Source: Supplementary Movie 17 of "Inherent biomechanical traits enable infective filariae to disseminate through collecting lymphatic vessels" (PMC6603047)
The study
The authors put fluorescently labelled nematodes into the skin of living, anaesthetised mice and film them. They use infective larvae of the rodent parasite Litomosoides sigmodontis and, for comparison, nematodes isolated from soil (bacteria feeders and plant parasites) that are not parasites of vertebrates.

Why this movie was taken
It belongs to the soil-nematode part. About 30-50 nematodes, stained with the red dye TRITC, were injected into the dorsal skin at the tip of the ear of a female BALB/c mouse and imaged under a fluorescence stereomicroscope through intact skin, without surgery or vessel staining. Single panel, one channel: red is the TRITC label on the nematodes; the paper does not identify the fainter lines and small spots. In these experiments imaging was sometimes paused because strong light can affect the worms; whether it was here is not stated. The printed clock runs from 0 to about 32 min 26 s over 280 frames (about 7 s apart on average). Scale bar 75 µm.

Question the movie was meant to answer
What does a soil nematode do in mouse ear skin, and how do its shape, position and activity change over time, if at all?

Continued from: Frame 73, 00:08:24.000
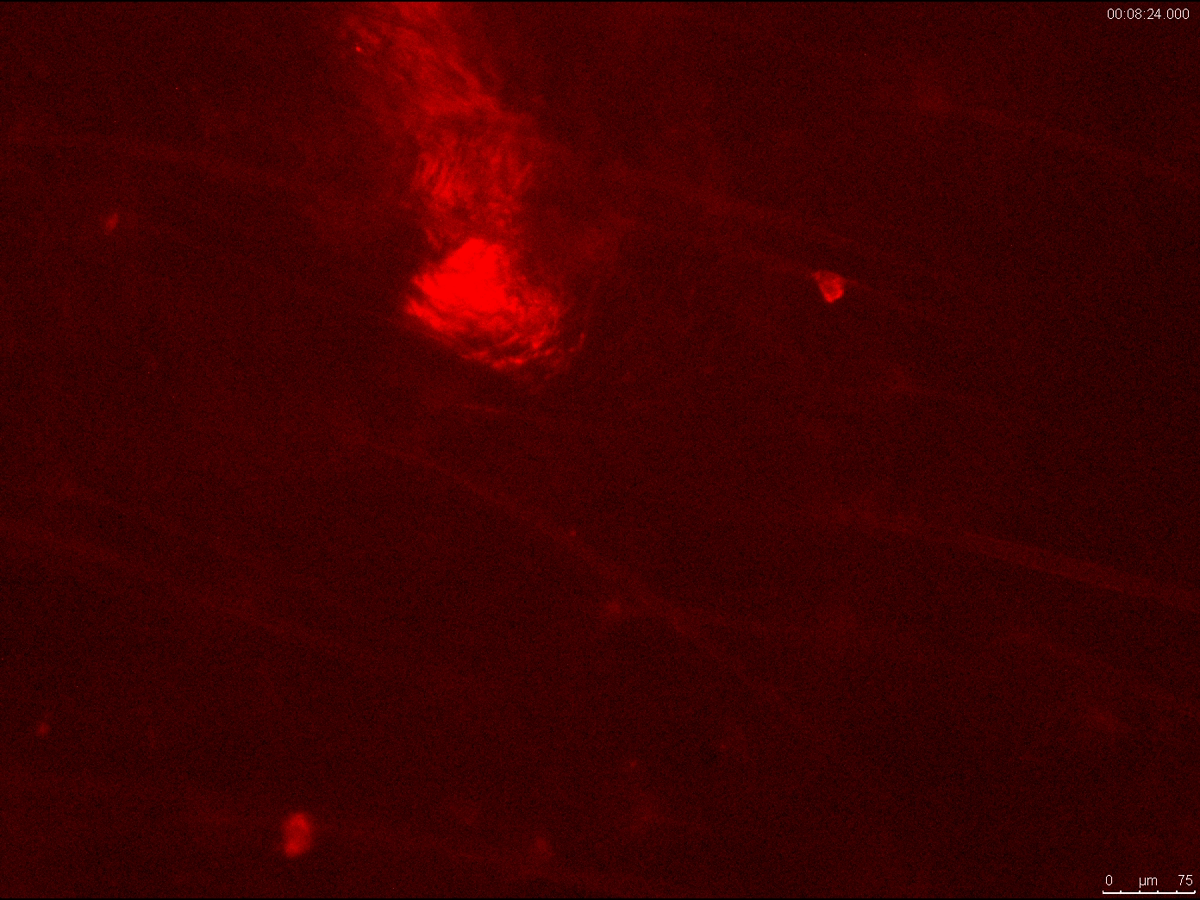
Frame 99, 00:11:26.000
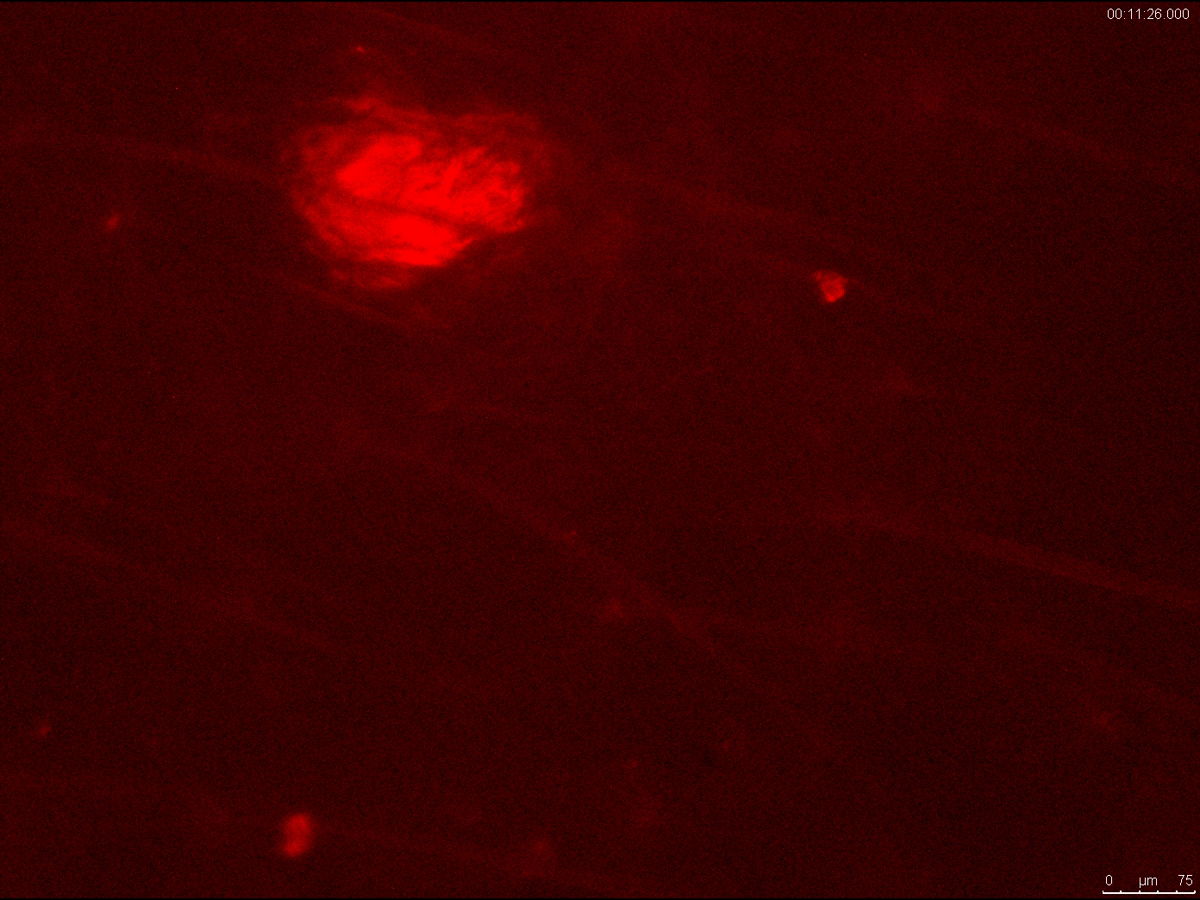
The worm abandons its outward advance and folds back into a compact mass, so the last note's directed movement did not become sustained travel. Until 9:27 it changes slowly: its rear thins and part of the old bend fades while the leading limb still reaches out of view, consistent with the rear being drawn forward. By 9:55 the body has rearranged into a broad mass beside the limb's base. Between 10:23 and 10:58 the limb itself disappears as the mass brightens, probably because the front is pulled back and folded in. Sinking deeper could hide the limb, but would not by itself explain the gain in label.

By 11:26 the mass spans roughly 200 by 160 µm, its centre about 80 µm from the earlier rear mass. The worm has thus relocated slightly, then folded again, probably in loose or fluid-filled matrix. The dark line across it could be a gap between folds or an overlying fibre.

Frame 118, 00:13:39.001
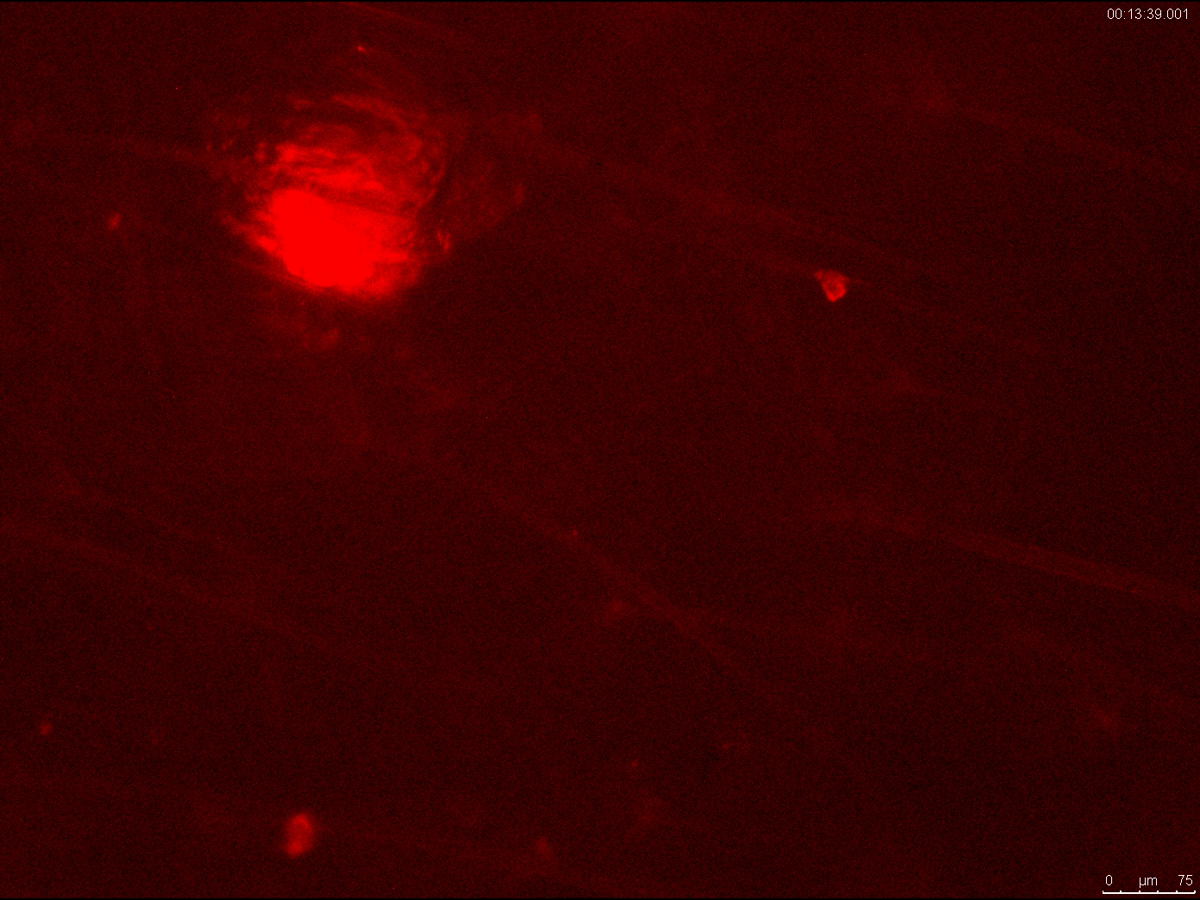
The worm probes, withdraws, probes again, then shifts its bulk into the ground it probed, so its muscles still move the body more than 13 min after filming began. By 11:47 most of the label has gathered at one end of the mass while a narrower limb extends about 150 µm from it. The limb is pulled in completely by 12:15, is out again on the same side by 12:29, shortens and has largely withdrawn by 12:57. At 13:18 it is back, broader, and by 13:39 most of the saturated label lies where it had been. The bulk thus moves about 120 µm in 42 s, after staying within about 10 µm for a minute while the limb went in and out.

The order suggests that one part of the body reaches out and the rest is drawn after it, although unfolding and refolding within a soft pocket could look the same. The net shift since 11:26 is only about 75 µm, and the body is compact again: active, but not travelling steadily. The dark line seems to keep its place in the skin as the body rearranges, favouring an overlying fibre or hair over a gap between folds.

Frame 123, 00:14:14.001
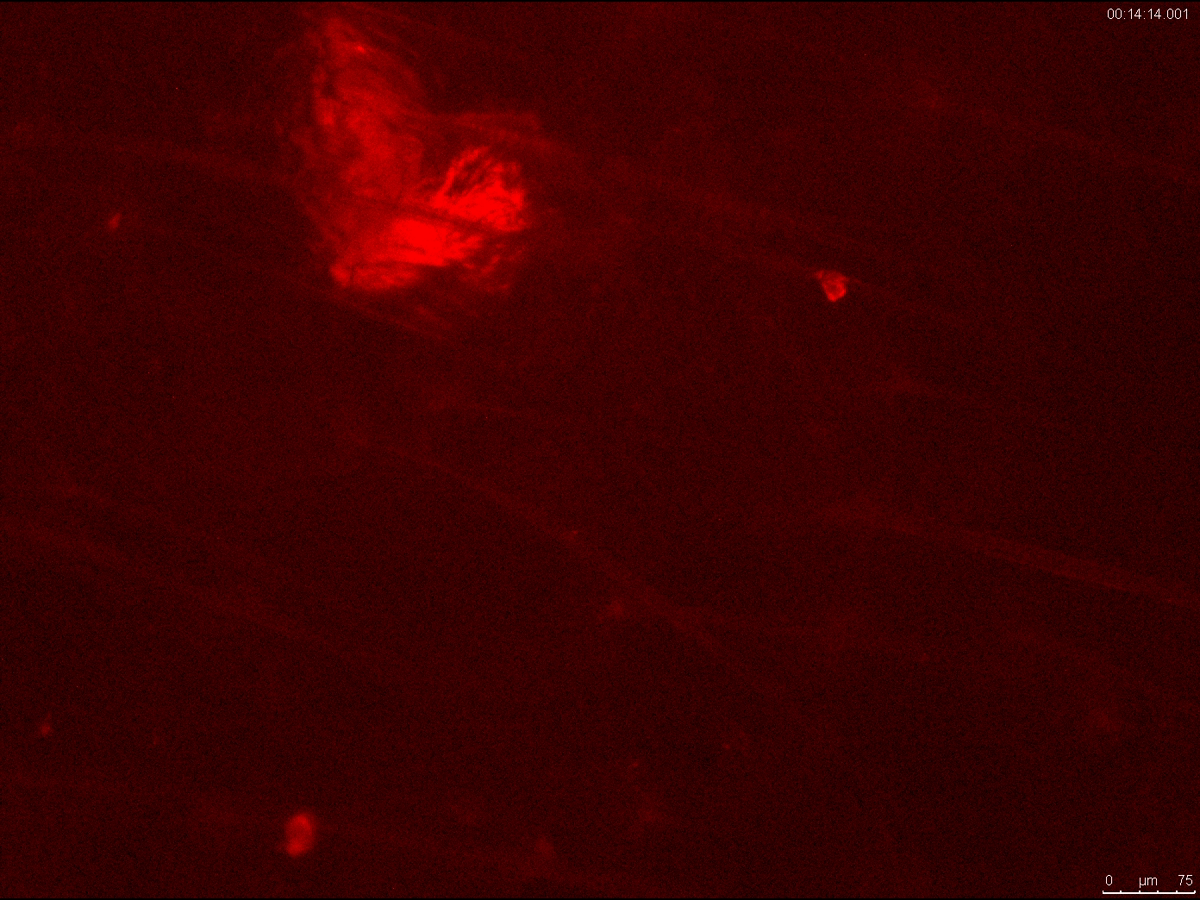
The worm unpacks its coil by sending body out in two directions, so the compact mass was a temporary posture rather than paralysis or exhaustion. At 13:46 label spreads from the saturated part into the dimmer part of the mass, and from 13:53 a blunt bulge pushes out on one side, brightening by 14:00. A notch then deepens between this bulge and a second limb, leaving a V with one arm about 200 µm long and the other about 170 µm by 14:14. Together they nearly match the roughly 400 µm traced earlier, which supports one worm, and the loss of saturation fits folds being separated.

The bend joining the arms slips about 60 µm toward the new ground, so the surroundings probably grip it only partly. The centre moves about 70 µm, again well under a body length, and with both ends extending this is more like uncoiling than crawling. The dark line runs on beyond the body as a faint tissue line, strengthening the case for an overlying hair, fibre or vessel.

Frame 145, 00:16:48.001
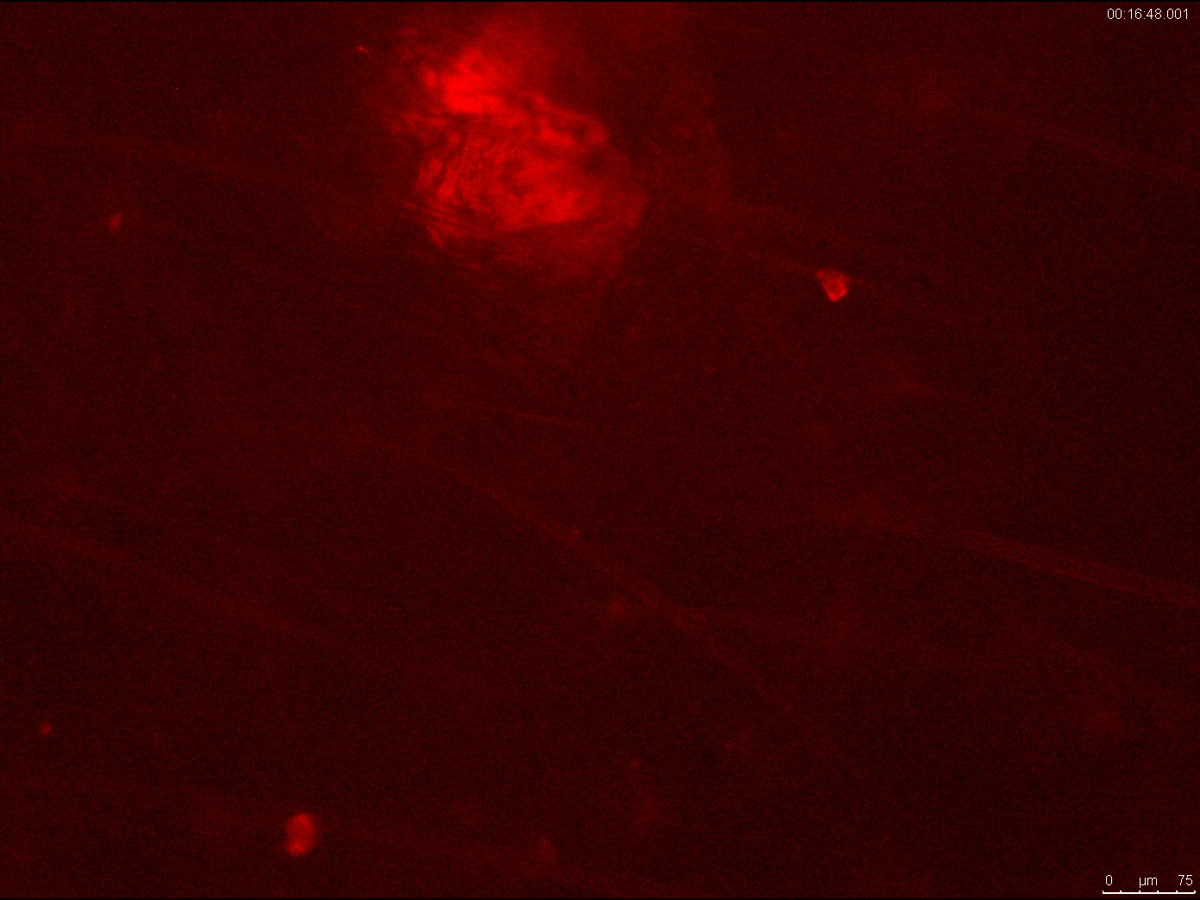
The worm draws its spread body back into a coil, then holds a nearly constant posture for about 50 s, so the two-way extension at 14:14 did not lead to travel. By 14:42 the V has gone: most of the label lies in a bright bulk, while a dim limb reaches backward, beyond the old bend. That limb is drawn in by 15:03 as the bulk saturates, which fits body being folded in better than simple sinking. By 15:31 the mass has loosened and spread toward the edge of the field, and from 15:59 its outline barely changes.

The centre has moved only about 85 µm since 14:14, about 60 µm of it by 15:03 as the limb was drawn in, so the worm again relocates in short bursts between pauses. This stillness is probably rest or confinement; earlier standstills ended in movement, so it need not mean exhaustion or death. The softer glow and streaked texture suggest that overlying tissue scatters the light, perhaps because the worm lies deeper, and would hide small movements.

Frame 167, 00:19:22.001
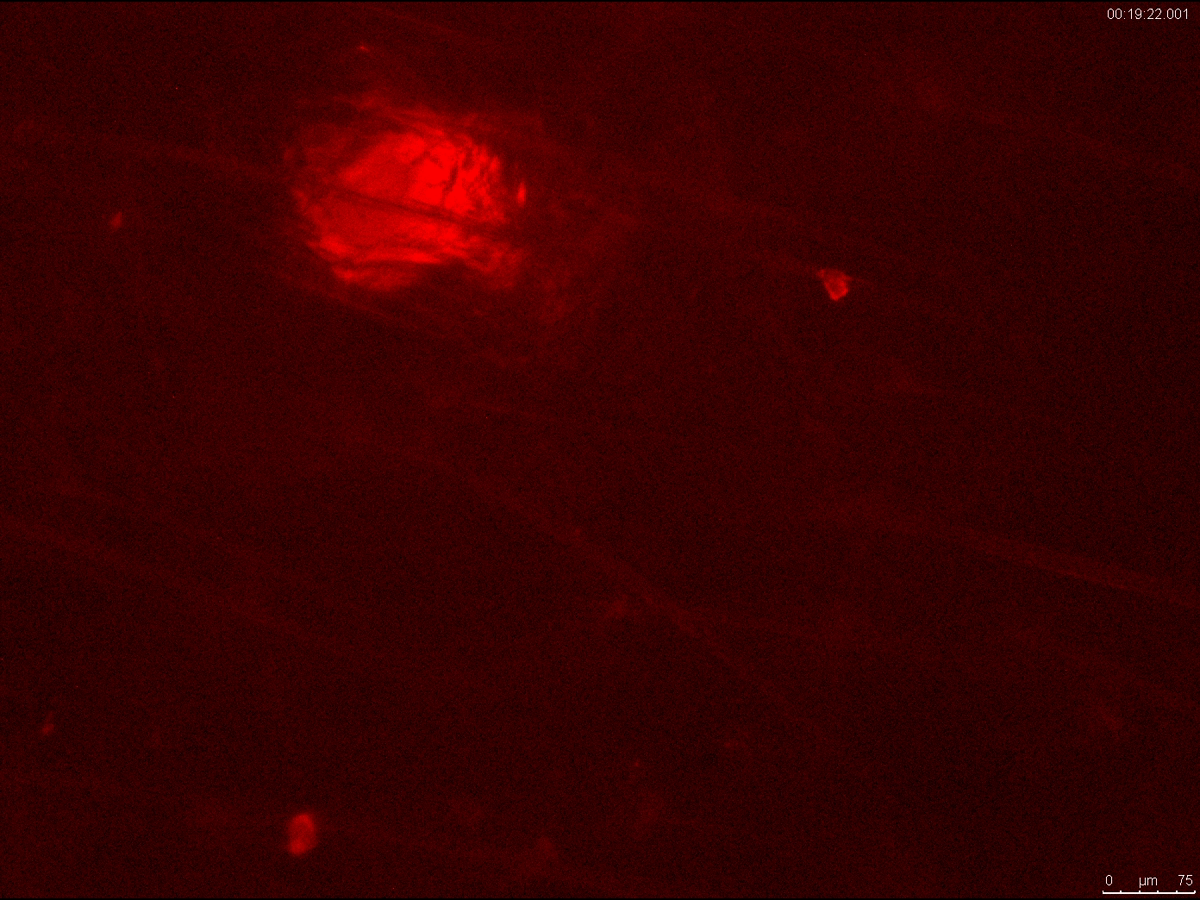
The worm ends its pause and goes through another cycle of coiling, stretching and refolding, so the stillness at 16:48 was rest or confinement, not death. Its outline barely changes until about 17:16. By 17:37 label gathers in two patches, and by 18:05 the body appears to form a ring about 200 µm across around a dark centre, probably an open loop. It bunches up by 18:33, then stretches over about 300 µm by 18:54, from the edge of the field to a tapered end. By 19:22 it has gathered again, its centre moved nearly 90 µm, while the small spots in the skin stay put. It is now back where it lay coiled at 11:26: the two outlines overlap by about 80%, so it has probably returned to a space it had already opened.

Most of that shift comes in the last 28 s, so stretching may let one part take hold before the rest is drawn over. Refolding sideways in a loose pocket could look the same. A dark line across the body continues as a faint tissue line beyond it, so it probably lies above the worm. The sharper, brighter label suggests the worm is nearer the surface or better focused.

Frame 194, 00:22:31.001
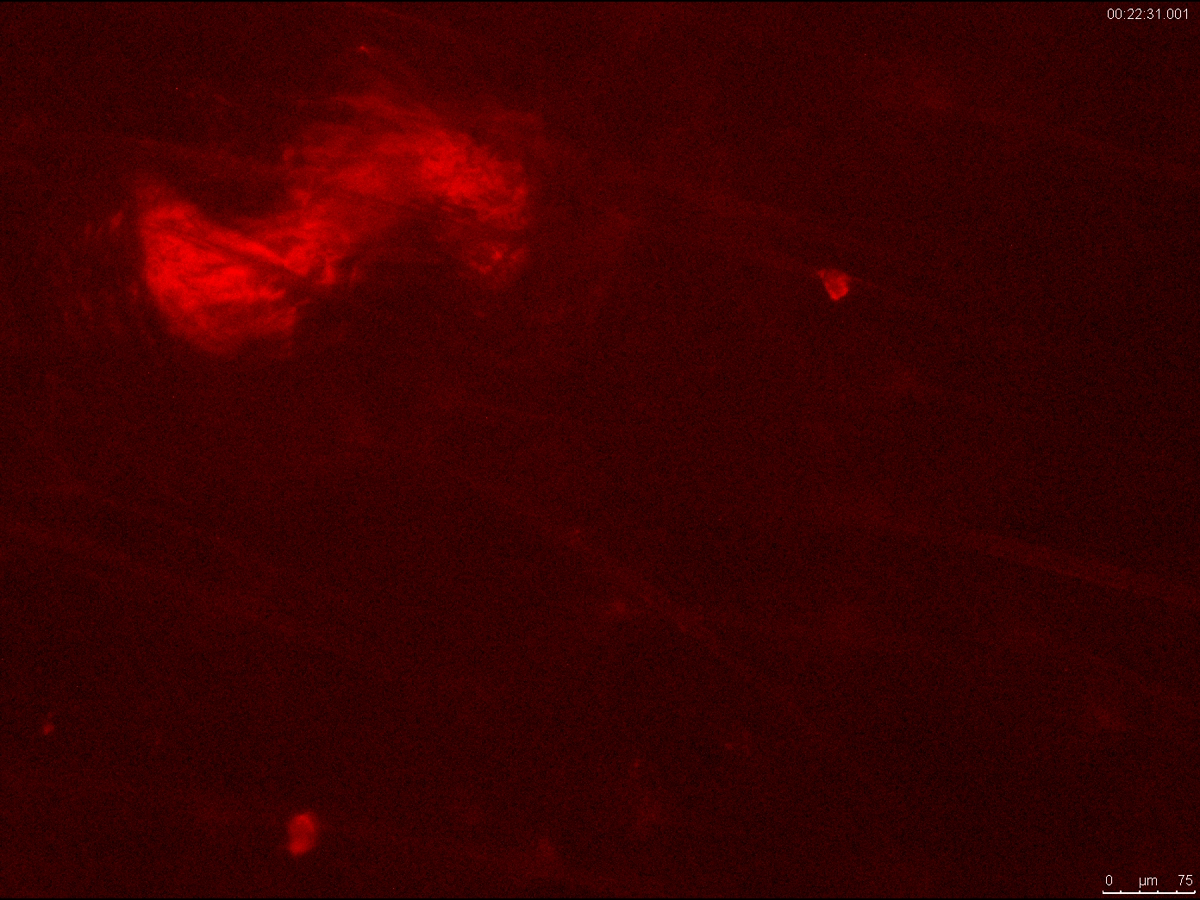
The worm repeatedly pushes body out on the same side of its coil and takes it back, then finally unfolds through that side into new ground. A broad lobe swells there by 19:50 and is gone by 20:25. Meanwhile a thin, dim limb reaches out next to it from about 19:50, and with this limb extended the worm holds almost still from about 20:04 to 20:46, a second pause. The limb goes in and the lobe returns by 21:00, then withdraws, so that at 21:28 the body has almost the posture it held at 19:22. The lobe reappears by 21:56, and by 22:31 the worm lies in an open S spanning about 330 µm, its bulk roughly 180 µm from the centre of the old coil.

For more than two minutes, then, its muscles reshape the body without moving it on, and almost all of the roughly 85 µm shift of its centre falls in the last 35 s. The repeated use of one side suggests looser matrix there, perhaps a route it used before. The other end still occupies the old site, so uncoiling explains this as well as crawling does; whether that end follows will be the better test.

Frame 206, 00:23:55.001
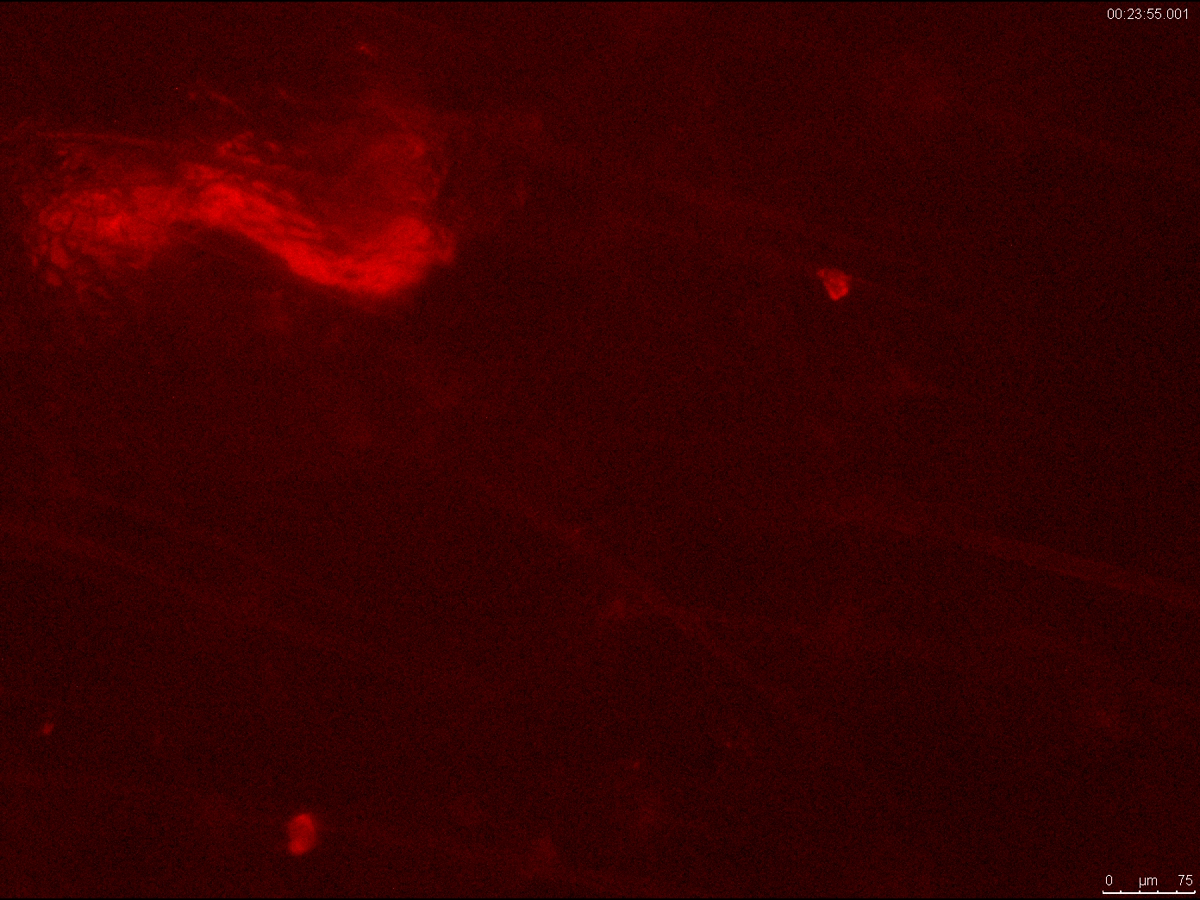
The worm undulates strongly and its rear now partly follows, so the unfolding at 22:31 becomes a modest relocation rather than uncoiling alone. The hook at the old site retracts by 22:45, and the saturated part of the body thickens by 22:59. The body then alternates between two postures: a V whose turn lies at the forward site (22:59 and 23:41), and a longer curve whose turn lies about 120 µm further back (23:13 and 23:55). Alternating contraction of opposing muscles would produce this, though faster bending could be missed between frames.

At the forward site the body swings sideways by roughly 80 µm, from trough to crest, so the surroundings there yield and much of its effort probably goes into slip. Even so, by 23:55 the leading end has gained about 85 µm and the rear boundary has drawn in about 60 µm. Diffuse label still marks part of the old site, perhaps a deeper rear limb. The gain remains well under one body length, and earlier gains were lost.

